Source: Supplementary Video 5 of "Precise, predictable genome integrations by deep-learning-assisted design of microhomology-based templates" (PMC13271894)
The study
The authors use CRISPR–Cas9 with repair templates carrying short repeated sequences that match the cut site. They test whether this can insert DNA into cells and animals, including adding fluorescent tags to an animal's own proteins.

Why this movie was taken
It is part of the protein-tagging tests in the frog Xenopus tropicalis. In an injected (F0) animal, the last exon of myh9 (non-muscle myosin IIA) was targeted with a cassette encoding the fluorescent protein mBaoJin plus ALFA and FLAG tags. The movie shows live epidermis in one panel. Brightness reports tagged Myh9; the black-red-yellow colours appear to be a false-colour intensity scale, with yellow brightest, but the paper does not give a key. The caption says embryo; the matching figure describes living stage 45 tadpoles, which were anaesthetised for imaging. The exact microscope is not stated for this movie. 24 frames, printed clock 0 to 115 s, so about 5 s apart. Scale bar 5 µm.

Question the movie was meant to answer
Where is the tagged Myh9 signal in living epidermis, and does it change over about two minutes?

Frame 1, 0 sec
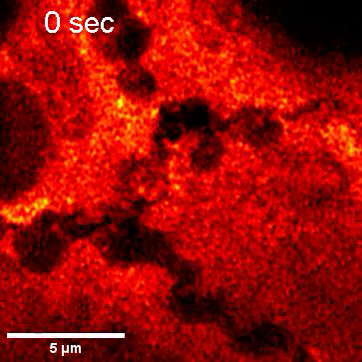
The epidermal cells of this tadpole carry mBaoJin fused to the end of their own Myh9, so the signal reports non-muscle myosin IIA made from the edited gene. The heavy chains pair and, in other cells, assemble through their tails into bipolar filaments about 300 nm long. These pull on actin in the cortex and near junctions, setting tension and cell shape. Phosphorylation of the light chains and heavy chains shifts myosin between filaments and a soluble pool, so cortical patterns can change within tens of seconds. The movie tests whether the tagged protein takes up a plausible pattern in living skin and whether that pattern moves.

At the start, Myh9 fills broad, finely grained areas of cytoplasm or cortex, with denser patches and one short, intense band on the left beside a large zone of low signal, possibly a nucleus. No stress-fibre-like cables stand out, and the grain may be partly detector noise. Myosin is scarce in rounded compartments about 1–2 µm wide, some linked in chains. These are probably vesicles, granules or yolk that exclude it, though the chains could also follow gaps between cells. The empty upper right corner may be an unedited cell, since F0 animals are often mosaic, or tissue out of focus.

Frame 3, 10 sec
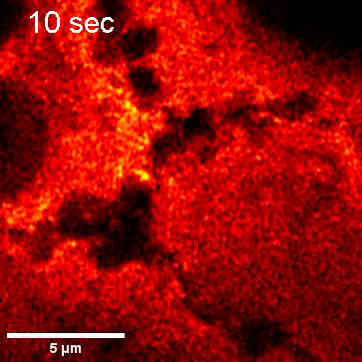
The Myh9-poor spaces are being remodelled within seconds, so much of this network is not a set of rigid inclusions. Near the intense band, the rounded compartment largely fills with signal, while the neighbouring space opens into a broad hollow whose tip advances by somewhat under 1 µm. Along the lower chain, the Myh9-rich regions on either side close in, leaving a narrow dark seam where the chain had been about 1 µm wide. Where the upper-left territory faces two others, the largest cluster of rounded spaces also flattens into a slanting seam and loses about half its dark area. This favours clefts between moving cell margins or folds over yolk, though deformable vesicles or a small focal shift could look similar. The upper pair stays rounded and shifts only slightly, so it may be a different kind of compartment.

Myh9 also becomes uneven in new places: a short bright focus appears at the hollow's tip by 10 seconds, while the original band becomes weaker and more broken. Local filament assembly or cortical flow could concentrate myosin there, but one frame cannot show contraction.

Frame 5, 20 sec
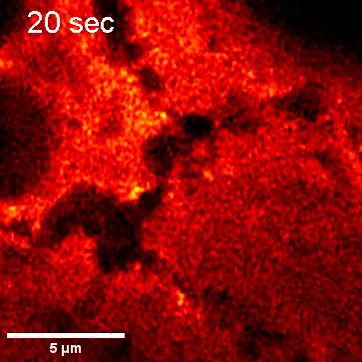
The Myh9-rich margins around the large hollow keep reshaping, and the bright focus moves with its margin. On the upper side, one part of the margin draws back while the part carrying the focus advances about 0.7 µm into the hollow, mostly in the last 5 seconds. The hollow becomes an arch with a new oblique arm. The focus lasts through the interval, so it is unlikely to be detector noise; it could be a cluster of myosin filaments carried with the cortex, but whether it drives the movement is unclear.

A second Myh9 streak, about 1 µm long, forms along the lower seam by 15 seconds and is more compact at 20, which fits local contraction or partial disassembly.

The upper pair now narrows and shrinks too, so my earlier suggestion that it was a separate, stable kind of compartment looks weaker. These spaces line up between Myh9-rich territories, as clefts between neighbouring cells might, though changing focus or deforming vesicles remain possible.

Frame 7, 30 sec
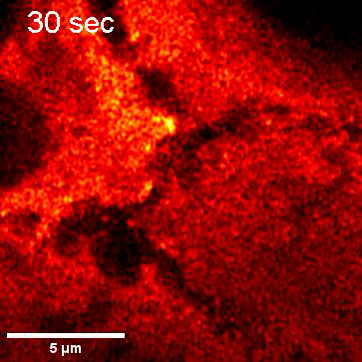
Myh9 is concentrating at a corner of the upper-left territory, facing two others. A faint spot at 20 seconds is already the most intense focus by 25 and stronger still at 30, as the corner advances about 0.4 µm. Filament assembly or cortical flow would fit; compression of the cortex or a focal change could also contribute. Next to it, the rounded compartment stays open until 25 seconds, then flattens into an oblique slit, while its lower partner gradually fills with weak signal.

The older focus beside the large hollow fades at 25 seconds, then appears brighter and elongated about 0.5 µm along the margin, so cortical myosin may be both moving and turning over.

Below the hollow, the seam opens into a continuous cleft about 3 µm long as the Myh9 streak there disappears, consistent with filament disassembly and released tension. The hollow now joins seams separating three territories, strengthening the cell-boundary reading, though no membrane marker confirms it.

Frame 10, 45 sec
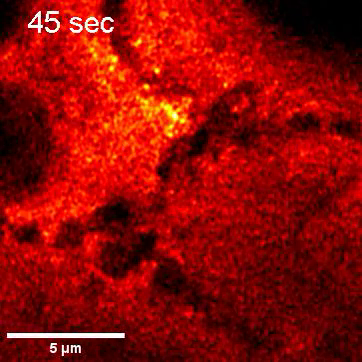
The upper-left territory pushes its corner about 0.5 µm toward its neighbours by 35 seconds, then keeps creeping forward more slowly. The most intense Myh9 focus shifts by less than 0.5 µm while the accumulation around it spreads, from a patch of roughly 1 µm behind the new edge at 35 seconds to an oblique one of about 2.5 µm at 45. Actin growth or cytoplasmic pressure may therefore extend the edge while myosin contracts or braces the cortex behind it, though actin is not labelled. The narrow space above the corner thins to a slit at 35 seconds and has almost closed by 45.

The older focus beside the hollow is gone by 35 seconds. A narrow cleft persists there until 40, then its lower part fills with signal, so losing concentrated myosin does not simply open gaps. The hollow itself divides into rounded spaces as Myh9-containing strips separate them, and its largest space gains weak signal by 45. Interdigitating cell margins could do this, but overlap in depth, vesicle deformation or a focal shift remain possible.

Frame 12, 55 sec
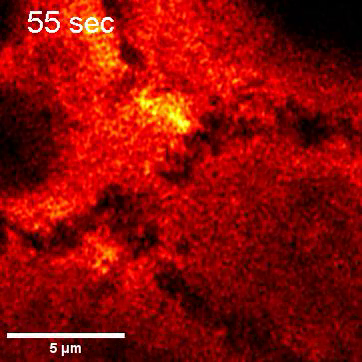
The territory below the hollow now fills part of it, and Myh9 concentrates where it does so. The hollow's largest space, about 1.5 µm wide and already gaining weak signal, is mostly occupied by 50 seconds. Two small foci appear on its left side by then, and by 55 they give way to a looser patch about 1 µm across in the newly filled area. Cytoplasm probably moved in first, with myosin assembling or being swept together behind the edge, much as at the upper-left corner. Overlapping cell margins or a focal shift could also raise the signal.

At that corner, Myh9 stays concentrated as the margin creeps forward another 0.3 µm, and its patch becomes an oblique band nearly 3 µm long, so this is the most persistent accumulation so far. The cleft facing it breaks into irregular pockets, while the slit above stays closed near the corner but reopens as a rounded space farther up, beside a thickening Myh9 band. Closure is therefore local and reversible, and nearby myosin enrichment does not predict it.

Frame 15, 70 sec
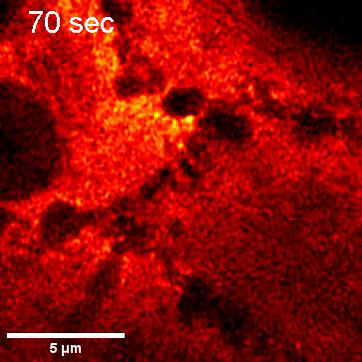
The upper-left territory is tightening its corner as smooth pockets open around it. Its oblique Myh9 band first curves along the edge, then gathers at the tip by 65 seconds, just as a small notch appears above. By 70 the notch has become a rounded space about 1.7 by 1.2 µm, and the focus has broken into spots along its lower rim. Myosin contraction may have pulled the margin back, by about 0.3 µm, before filaments dispersed, but fluid trapped between cells or a swelling vesicle could also make so smooth a pocket. The facing cleft likewise rounds up, while the territory's lower margin straightens, as an edge under tension would.

Near the hollow, the newly filled area stays mostly occupied although its Myh9 patch shrinks to a streak and then weakens, so concentrated myosin was not needed to hold it closed. A different space, about 1.5 µm wide, opens by 60 seconds some 2.5 µm away, at the hollow's far end, and a narrow cleft cuts into the lower territory beside the streak. Opening and closing therefore shift along the boundary. The probable nucleus is slightly larger and sharper, so a focal shift may contribute.

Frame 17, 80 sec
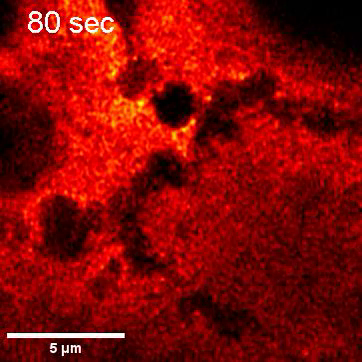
The upper-left territory is losing ground around its corner, which is drawn into a narrow, Myh9-rich neck between two opening spaces. The upper pocket rounds up to about 1.8 µm across, growing mostly by 75 seconds. Its roundness suggests fluid pressure inside, in a vesicle or trapped between cells. Myh9 thins to an arc on its lower rim by 75 seconds, then forms a short branched strip in the neck. Filaments may be bracing this strained cortex, or squeezing may simply crowd them together.

Below the neck, the seam widens by 75 seconds and joins a cleft running down between territories, consistent with margins peeling apart. The territory's lower margin becomes notched, so the tension I inferred from its straightness was not maintained. At the old hollow's far end, the new space grows mainly after 75 seconds, to roughly 2 by 2.6 µm. Elsewhere, the oblique gap farther below shrinks by about a third, so opening is not uniform. The probable nucleus stays sharp and only slightly smaller, which gives no sign of a large focal shift, though a small one remains possible.

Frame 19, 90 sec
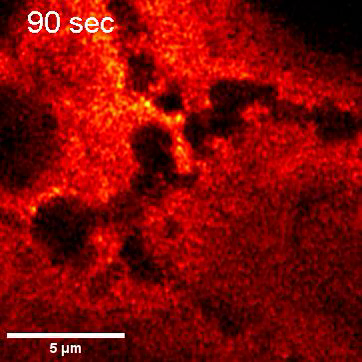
The upper-left territory's Myh9-rich neck is being drawn into a slender arm. The space below expands upward to about 1.7 by 2.2 µm, hollowing out the neck's inner side, while clefts on the far side widen and partly merge. A compact Myh9 patch at 85 seconds becomes a bent band by 90, and its lower end reaches about 0.8 µm farther. Myosin probably braces this narrow bridge as the surrounding margins separate, though thinning of the neck could also concentrate existing cortex, and the arm might instead be actively extending.

The upper pocket loses its smooth outline by 85 seconds and shrinks to about 1.1 by 0.8 µm by 90, so any pressure rounding it was short-lived. As it shrinks, a second rounded space deepens just above it in the seam beside the territory's Myh9 band. Fluid shifting between connected spaces could explain one closing as its neighbours open, but their volumes in depth are unknown.

Near the old hollow, the space widens to about 2.5 µm by 85 seconds, and Myh9 then forms a brighter arc on its upper rim. The farther oblique gap continues to fill. A tilted or folded boundary moving through focus could also make some spaces open and others close, but the probable nucleus hardly changes outline, which argues against a large focal shift.

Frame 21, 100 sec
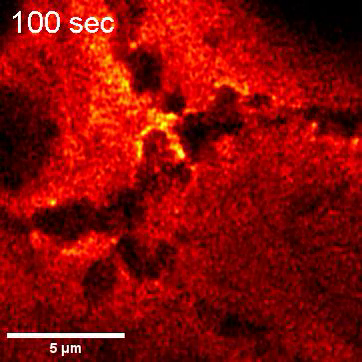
Myh9 is reorganising from a strip in the slender arm into a curved rim around the space beside it. By 95 seconds the arm thins to a sharp curve. By 100, Myh9 lines the space's top and both sides in an arch nearly 2 µm wide, while the arm's main Myh9 band extends no farther, so active extension now looks less likely. Filaments probably assembled or were swept into this cortex, bracing or tightening it; a membrane fold seen edge-on could also look bright. The space gains weak signal as the arch forms.

The territory below the old hollow advances its margin about 1 µm, flattening the hollow into a slot, and carries a Myh9-rich strip about 2 µm long behind its edge. A rounded space opens behind that strip, and the slot joins the cleft leading up toward the arch. This again fits cell margins sliding and peeling apart, although deformable vesicles remain possible.

The facing cleft's upper part fills over both 5-second steps, while the rounded seam space above the upper pocket keeps enlarging. The cleft's Myh9 arc is clearest at 100 seconds, as closure nears completion, so myosin enrichment here does not precede the movement.

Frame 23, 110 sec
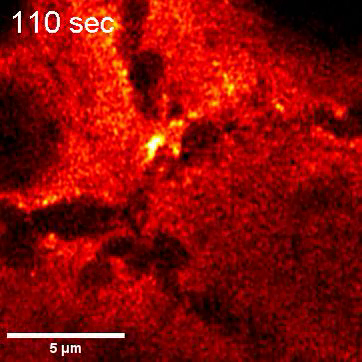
The upper-left territory's Myh9 arch is tightening, the clearest contraction-like sequence so far. It narrows from nearly 2 to about 1.5 µm by 105 seconds while its crown drops toward the space it lines, which has largely filled by 110. Myh9 then condenses on one side into a patch about 1 µm long, the most intense in the movie so far, leaving a smaller spot opposite. Filaments probably drew the curved cortex together, much as a purse string would, although a collapsing membrane fold could also crowd existing myosin.

Elsewhere, the facing cleft rounds into a pocket about 1.6 µm wide, and a string of Myh9 foci extends from the arm along the neighbouring margin. Above, the upper pocket has dwindled to a small remnant, while the separate seam space beside it elongates to about 2.5 µm and joins the boundary between territories, favouring cell boundaries over isolated vesicles.

Beside the old hollow, Myh9 lines the upper margin of the persisting slot, while the advancing strip opposite disperses. The rounded space behind that strip partly fills, but its neighbours merge and the oblique gap reopens.

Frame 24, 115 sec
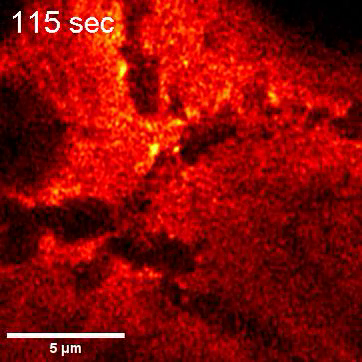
The upper-left territory's contracted Myh9 arch is now coming apart. Within 5 seconds the intense patch shrinks to a compact focus with a weaker tail running about 1 µm along the margin, and the opposite spot is reduced to a small dot. Filaments may have disassembled or spread through the cortex, or left the focal plane, so the purse-string-like tightening left no lasting ring.

The facing pocket stretches into an oblique cleft about 2.5 µm long, and the linked spaces below the old hollow become one smooth cleft of nearly 4 µm. Such fusion fits fluid-filled clefts between cell margins better than separate vesicles, though no membrane marker settles it. Myh9 in the strip between that cleft and the hollow stays at about its previous level, while a weak spot on the margin beside the elongated seam space strengthens into a compact focus.

Over the whole movie, tagged Myh9 fills the cytoplasm or cortex and repeatedly concentrates along moving margins. Most foci last only seconds to tens of seconds, and they often accompany or follow movement rather than precede it, so timing alone does not show that myosin drives it.

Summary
Non-muscle myosin IIA assembles into short bipolar filaments that pull on cortical actin, so its local concentration can shape cell margins. In this tadpole's epidermis, tagged Myh9 fills broad cytoplasmic or cortical areas and gathers briefly where several territories, probably neighbouring cells, meet around Myh9-poor spaces. At 0 seconds these spaces form rounded chains; by 30 the upper-left territory has advanced a corner, with an intense Myh9 focus at its tip. The corner creeps on until about 65 seconds while Myh9 spreads behind it as a band nearly 3 µm long. By 70 pockets open around the corner, and by 90 it is a slender, Myh9-rich arm. Myh9 then forms an arch at 100 seconds, which narrows and condenses by 110 and breaks up by 115, the clearest contraction-like sequence. Other spaces fill, open at shifted positions and merge, reaching nearly 4 µm at 115. They are probably fluid-filled clefts between cell margins, though deforming vesicles or movement in depth could contribute.

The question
The movie answers the question partly. Tagged Myh9 is spread through the cytoplasm or cortex, low in a probable nucleus, and enriched in patches along margins facing the gaps (0, 30, 90 and 115 seconds). Its pattern clearly changes: the corner focus at 30 seconds becomes spots by 70 and lines an arm by 90, and different foci are present at 115. Tissue drift in the plane is negligible. Movement in depth is not excluded, because a folded boundary passing through focus could open some spaces and close others; the probable nucleus changes its edge by only about 0.5 µm through 110 seconds, so a large focal shift is unlikely. The single plane, without membrane or actin markers, cannot separate cytoplasm from cortex or filament assembly from flow. No untagged control is shown, so tag specificity and normal function remain untested here.

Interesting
First, the upper-left corner advances, gains Myh9 behind its edge, then is drawn into an arm over about 60 seconds. In blebbing cells, expansion stops after roughly 10–30 seconds, an actin cortex reforms, and its contraction, thought to be driven by myosin, retracts the bleb over 1–2 minutes (PMC4632591). A similar cycle here is a guess (low to moderate confidence); imaging actin and membrane in fast z-stacks, with and without ROCK or myosin inhibition, would test it.

Second, the gaps open, close and merge within seconds. In embryos, pressurised fluid can open microlumens at cell–cell contacts (PMC10656516). Here the gaps may be lateral spaces beneath sealed apical junctions, allowing margins to slide without breaching the skin (moderate confidence that they are intercellular, low on depth). A membrane marker, a junction marker and dextran applied outside or injected into the tissue would test this.

Third, the lower-right territory stays dimmer than the upper-left one throughout, and its displayed brightness falls by about a third while the upper-left one stays nearly steady. Mosaic editing or different allele number could explain a constant difference; a slow depth change or bleaching could explain the fading, though bleaching alone should also dim the upper-left territory (low confidence). Z-stacks normalised to a membrane marker, and comparison with stably inherited F1 animals, would help.

